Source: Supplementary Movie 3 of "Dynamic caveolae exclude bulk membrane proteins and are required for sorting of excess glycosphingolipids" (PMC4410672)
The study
Caveolae are small flask-shaped pits of the plasma membrane whose coat is built from caveolin and cavin proteins. The authors use genome editing to tag these proteins at their endogenous loci in NIH3T3 mouse fibroblasts, avoiding overexpression, and study the dynamics of caveolae, their membrane content and their part in membrane traffic.

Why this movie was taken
It is part of the basic description of the doubly edited line, with no drug or other treatment described. Live cells express caveolin-1-GFP (presumably green) and cavin-1-mCherry (presumably red); overlap would look yellow. Imaging is by total internal reflection (TIR) illumination, which shows only a thin layer next to the coverslip, so objects leaving that layer fade. The file is one very small cropped two-colour overlay (40 by 67 pixels, 16 frames), without a clock or scale bar in the frames shown. It was acquired at 1 frame per second and plays at 15x real time. The size of the crop is not stated.

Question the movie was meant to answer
How do structures carrying the two tagged proteins behave over time, and how do the two signals relate to each other in them?

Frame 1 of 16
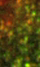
The fibroblast's ventral plasma membrane is dotted with caveolae, flask-shaped pits some 60 to 80 nm wide. In other work, caveolin-1, an integral membrane protein, oligomerises during its passage through the secretory pathway into 8S complexes, which are thought to join into larger 70S assemblies in the Golgi before reaching the surface [PMC10394380]. Cavin-1, a soluble trimer, binds from the cytosol to caveolin- and lipid-rich membrane, first meeting caveolin at the plasma membrane [PMC3754886], and completes the coat. Most assembled caveolae are thought to be long-lived and to stay put; a minority bud off, and tension can flatten them and release cavin. Both proteins here come from their own loci, so the ratio of caveolin-1-GFP to cavin-1-mCherry should be closer to the cell's natural balance than after overexpression. The test is whether the two signals stay together as structures sit, move or leave the illuminated layer.

At this moment many puncta carry both proteins, as expected for coated caveolae, but in unequal proportion: a few bright spots are dominated by caveolin-1, others by cavin-1. Each blurred spot could be one caveola or a cluster. One corner has a diffuse, cavin-1-rich haze, possibly cytosolic cavin or deeper, out-of-focus signal. The caveolin-rich spots might be membrane carriers lacking cavin, though display scaling and channel offset could also skew the ratio. A single frame cannot show which are mobile.

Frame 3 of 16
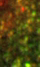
Most caveolae hold their place over these two seconds, as expected for coats anchored in the plasma membrane, while one cavin-1-rich structure appears to travel among them. A spot emerges near the top edge of the crop after one second, then a slightly brighter one lies roughly one and a half to two spot-widths deeper into it a second later, with nothing at the first site. The simplest reading is one moving carrier, probably a budded caveola or cluster hauled along the cytoskeleton, although one step this short could still be a diffusive excursion. Two separate arrivals from deeper cytoplasm remain possible.

Its weak caveolin-1 signal need not mean that cavin-1 has left caveolin: if the channels were recorded one after the other, a fast carrier would show its two proteins at different places. A carrier still some way above the coverslip would also look poorer in caveolin-1, because the light that excites GFP reaches less deep than the light that excites mCherry.

The caveolin-1-rich spots stay put, making my suggestion that they are mobile carriers less likely, though docked ones could look the same.

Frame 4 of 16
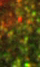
The cavin-1-rich carrier speeds up as it continues into the crop, covering about a sixth of the crop's length in one second against a tenth in the second before, and leaving no comparable spot at its last position. A third successive position along a roughly consistent course strengthens the single-carrier reading over separate arrivals. Sustained, directed and accelerating travel points to a motor, probably on a microtubule, and suggests that its membrane has detached from the plasma membrane, although neither the track nor the budding is visible. Its cavin-1 signal is now clearly brighter and a little broader, perhaps because it has come nearer the coverslip, with some smear during the exposure or more than one caveola travelling together.

Caveolin-1 is still much weaker on it. A faint caveolin-1 patch lies behind it on the path, where a sequentially recorded channel could put it; this patch was not there in the preceding seconds, so it probably belongs to the carrier rather than to a resident caveola.

Most other caveolae stay in place. In the bright caveolin-1 spot near the bottom, caveolin-1 shifts and dims on the side where cavin-1 lies, so the cavin-1 there looks more exposed, but its own amount hardly changes and recruitment is not indicated.

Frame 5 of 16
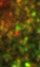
The travelling carrier now appears to hold caveolin-1 as well as cavin-1, so it is probably caveolar membrane that kept its coat while moving, rather than cavin alone. It runs on along roughly the same course, still faster, about a fifth of the crop's length in one second, and a compact caveolin-1 spot appears directly behind the cavin-1 spot where there was only faint background a second ago.

A carrier this fast would look split if caveolin-1-GFP were recorded a fraction of a second before cavin-1-mCherry, which fits the trailing order. Two carriers following each other, or one elongated carrier with the proteins at opposite ends, remain possible. If timing is the cause, the gap should close when the carrier slows or stops. The faint caveolin-1 patch that trailed it a second ago fits the same pattern, and the gap has widened slightly as the carrier has sped up.

The surrounding caveolae stay in place, so the run belongs to this carrier and not to the cell or stage.

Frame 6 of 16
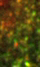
The carrier travels with both coat proteins, which strengthens the view that caveolar membrane moves without shedding its cavin. Cavin-1 advances by a little under a fifth of the crop's length, the caveolin-1 spot moves somewhat further, and neither leaves a comparable spot behind, so the trailing caveolin-1 was not a stationary caveola that the carrier happened to pass. Some caveolin-1 signal now also overlaps the cavin-1.

The gap between them has roughly halved, from about a third of the one-second step to about a fifth. A rigid, elongated carrier would have kept its gap; a delay between channels predicts this if the carrier was already slowing when the image was taken, although two linked carriers closing up could do the same. If the pixels are near 0.1 µm, a guess, the speed is around 1 µm per second, typical of microtubule motors.

Cavin-1 dims by about a fifth without broadening, while caveolin-1 is drawn out along the path and its summed signal rises a little. Caveolin-1's share has therefore grown several-fold since the carrier appeared. A change of depth alone would move both signals the same way, so I cannot tell whether the shift reflects recording the channels at different moments and heights or a real change in composition. The surrounding caveolae largely stay put.

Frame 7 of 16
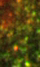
The carrier has slowed sharply, and caveolin-1 and cavin-1 now largely coincide on it, as predicted if the earlier split came from recording the two channels at slightly different times. Cavin-1 advances only about a third as far as in the previous second, while caveolin-1 moves further and almost closes the gap, leaving a thin caveolin-1 fringe behind. This makes one compact piece of coated caveolar membrane the most likely cargo and weakens the idea of a long carrier with its proteins at opposite ends, although a trailing carrier catching up could look similar.

The slowing could reflect a motor pausing, an obstacle such as a filament crossing, or tethering near the plasma membrane; none of these is visible. In other cells, vimentin filaments hold up caveolin-1 vesicles that run into them [PMC7650580]. The cavin-1 signal also recovers by about half in total, which smear alone cannot explain because smear spreads light without removing it; the carrier has probably come closer to the coverslip. Caveolin-1 becomes more compact but hardly changes in total. Most neighbouring caveolae stay in place.

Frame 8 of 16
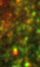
The carrier keeps creeping along its course rather than stopping, and both coat proteins brighten on it together. Cavin-1 advances a little less than in the last second, roughly a quarter of its earlier fast steps, so the slowdown is lasting. A motor working against drag or an obstacle, or a loose tether to nearby membrane, could do this, but neither is visible. Summed cavin-1 rises by about a third and caveolin-1 by about two thirds in this second. Approach to the coverslip is the likeliest cause, since it should raise the GFP signal more steeply than the mCherry signal; gain of further caveolar membrane could also do it.

Caveolin-1 again sits toward the trailing side, overlapping cavin-1 in the middle. The gap is far smaller than during the fast run, as a recording delay predicts at lower speed. Yet it was almost closed a second ago after a similar step, so a delay alone fits only if the carrier was briefly paused then and moving now. A short chain of caveolae with unequal protein content, turning as it goes, is again possible.

The bright caveolin-1 spot near the bottom now overlaps less with cavin-1, which lies beside it; with such back-and-forth, I would not read coat gain or loss there. Most other caveolae hold their places.

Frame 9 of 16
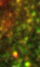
The carrier is still creeping along the same course with its coat intact, and caveolin-1 and cavin-1 have come back together on it. Cavin-1 advances about three pixels, roughly a quarter of its fast steps, while caveolin-1 advances more and loses the separate trailing fringe seen a second ago. Most of the body now carries both proteins, with only a cavin-1-rich leading edge. The offset has shrunk with the slower motion, as a delay between channels predicts, so a single compact coated carrier regains ground over the chain I raised last time. A chain shifting its orientation could still do this.

The carrier stays bright, so it remains within the thin layer by the coverslip, probably moving just beneath the plasma membrane. Slow but still directed movement suggests a motor working against resistance or a loose tether rather than capture at the membrane, though neither is visible. Most surrounding caveolae, including the bright caveolin-1-rich one near the bottom, hold their places.

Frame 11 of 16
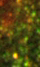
The carrier has almost come to rest, and its caveolin-1 and cavin-1 now coincide over nearly the whole body. It creeps forward only one to two pixels in two seconds, less in the second than in the first, and the cavin-1-rich leading edge shrinks to a thin rim. This is the test set up earlier: the gap was wide during the fast run and has closed as the carrier slows, so recording delay best explains the split, and a compact coated carrier is now clearly favoured over a chain of caveolae.

Loss of motor engagement or tethering to the plasma membrane could produce the stop. Caveolin-1 brightens by a further fifth while cavin-1 stays at the limit of the display, so the carrier remains near the coverslip, perhaps still settling toward it, with no sign of coat loss. Fusion cannot be judged, since in other work caveolar coats can stay assembled after fusing.

The bright caveolin-1 spot near the bottom shifts by less than a pixel and dims by about a quarter, perhaps local jitter or a small change in height; most other caveolae stay put.

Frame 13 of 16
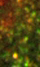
The carrier has now stopped, and it holds both coat proteins while at rest. Over these two seconds it stays within about a pixel of one spot, after a run in which it crossed a fifth of the crop in a single second. Caveolin-1 and cavin-1 remain superimposed throughout, further supporting a compact coated carrier whose earlier split came from recording delay. A thin cavin-1-rich rim persists even without travel, so this remainder is not due to motion; a small channel offset or display scaling probably explains it.

Such steady arrest suggests that the carrier is held, perhaps tethered or docked at the plasma membrane, or bound to a stalled motor or cortical actin. Its brightness neither jumps nor spreads, so nothing indicates coat disassembly, but fusion with the coat intact would look the same. For now it behaves like its neighbours, most of which only jitter and flicker in place, and by position alone it could no longer be told from a surface caveola.

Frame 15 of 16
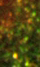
The carrier stays arrested with both coat proteins on it, extending its rest to about four seconds at essentially one position. A hold this steady after a fast run favours tethering or docking over a motor that briefly paused, though a stalled motor or actin trap would look the same. Caveolin-1 and cavin-1 still overlap without obvious fading or spreading, so nothing suggests that stopping triggers coat disassembly. The cavin-1 core is at the limit of the display, which would hide a small loss; caveolin-1 is not, and it holds.

The cavin-1-rich rim now lies mainly along one flank. A nearby caveolin-1-rich punctum has its cavin-1 signal skewed the opposite way, so the uniform channel offset I suggested cannot alone explain both; noise or closely packed caveolae with unequal content may contribute.

The bright caveolin-1 spot near the bottom overlaps more with cavin-1 again, but this has come and gone before, so it is not evidence of recruitment. Most other caveolae hold their places.

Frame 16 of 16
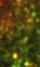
The carrier ends the movie still held in place with both coat proteins on it, about five seconds into its rest and with no measurable step in the last second. Caveolin-1 and cavin-1 overlap without fading or spreading, so the coat shows no sign of coming apart at this site. The hold is probably tethering or docking, but the movie ends too soon to exclude a long motor pause or to show fusion.

The cavin-1-rich flank keeps its side, and the nearby caveolin-1-rich punctum keeps its opposite skew, so noise, which I suggested last time, is less likely than closely packed caveolae with unequal content.

The cavin-1-rich haze reshuffles its grain within a second without resolving into a new carrier, as cytosolic or deeper signal plus noise would. Most other caveolae stay put, so over these 15 seconds a mostly static population contained one clear fast traveller, which apparently kept its cavin coat throughout.

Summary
Caveolin-1 sits in the membrane of caveolae, and cavin-1 binds it from the cytosol to complete the coat. Over 15 seconds most of the fibroblast's labelled puncta only jitter and flicker, as expected for caveolae held at the surface. One carrier behaves differently. It appears near the edge of the crop at about 1 s and runs inward until about 5 s, accelerating from a tenth to a fifth of the crop's length per second, probably driven by a motor on a microtubule. Cavin-1 leads and caveolin-1 trails during this run. From 6 s the carrier slows to about a third of that speed or less, and by 10 s it is almost stationary with its two proteins superimposed. It then stays within about a pixel until 15 s. The gap widens and shrinks broadly with speed, and in a companion movie of the same cell line cavin-1 also tends to lead in carriers moving in different directions, so a delay between channels probably caused it. The carrier is best read as caveolar membrane that kept its coat. Its budding, its track and any fusion are not visible.

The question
The movie answers partly. Many structures carry both proteins in unequal proportions, and most are static throughout (frames 1 to 16). One structure moves, and its caveolin-1 and cavin-1 travel and arrest together: they look separate at speed (clearly in frames 4 to 6), overlap for the most part while it creeps (frames 7 to 9), and coincide at rest (frames 11 to 16). Cavin-1 therefore apparently stays with moving caveolin-1 membrane. This rests on a single carrier, and the recording delay is inferred. Cavin-1 reaches the display limit on the resting carrier, which would hide partial coat loss, and the carrier's origin and fate lie outside the movie.

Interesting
The resting carrier is about four to five times brighter than the typical neighbouring punctum in both channels, and cavin-1 is clipped, so its true excess is larger. It could be a cluster of caveolae or a larger endosome bearing several coats, or simply lie closer to the coverslip. I am moderately sure it holds more than one caveola. Calibrated counting of fluorophores and correlative electron microscopy would test this.

The carrier goes from fast run to creep to a hold of about five seconds, and both coat signals brighten as it slows, with caveolin-1 gaining on cavin-1 over the whole journey. Descent toward the coverslip could explain part of this, because the evanescent field that excites GFP decays more steeply than the one for mCherry, a colour ratio that reports height in other work [PMC4595625]; gain of caveolar membrane could also contribute. The hold could be tethering before fusion, a stalled motor, or trapping by actin or by vimentin, which obstructs caveolin-1 vesicles in other cells [PMC7650580]. I am confident of the arrest but not its cause. Longer simultaneous two-channel imaging with microtubule, actin, vimentin and surface-accessibility markers, plus nocodazole, could separate these.

Some stationary puncta, such as two on the side away from the cavin-1-rich haze, remain richer in caveolin-1 for all 15 seconds, whereas the bright one near the bottom fluctuates and gains overlap with cavin-1 at the end. The steady ones could be caveolin-1 membrane with little cavin, or caveolae with different coat compositions. I am only weakly confident, because display scaling and close packing confuse the ratios. Registered, calibrated ratio imaging, with bleaching to measure cavin exchange, would test it.

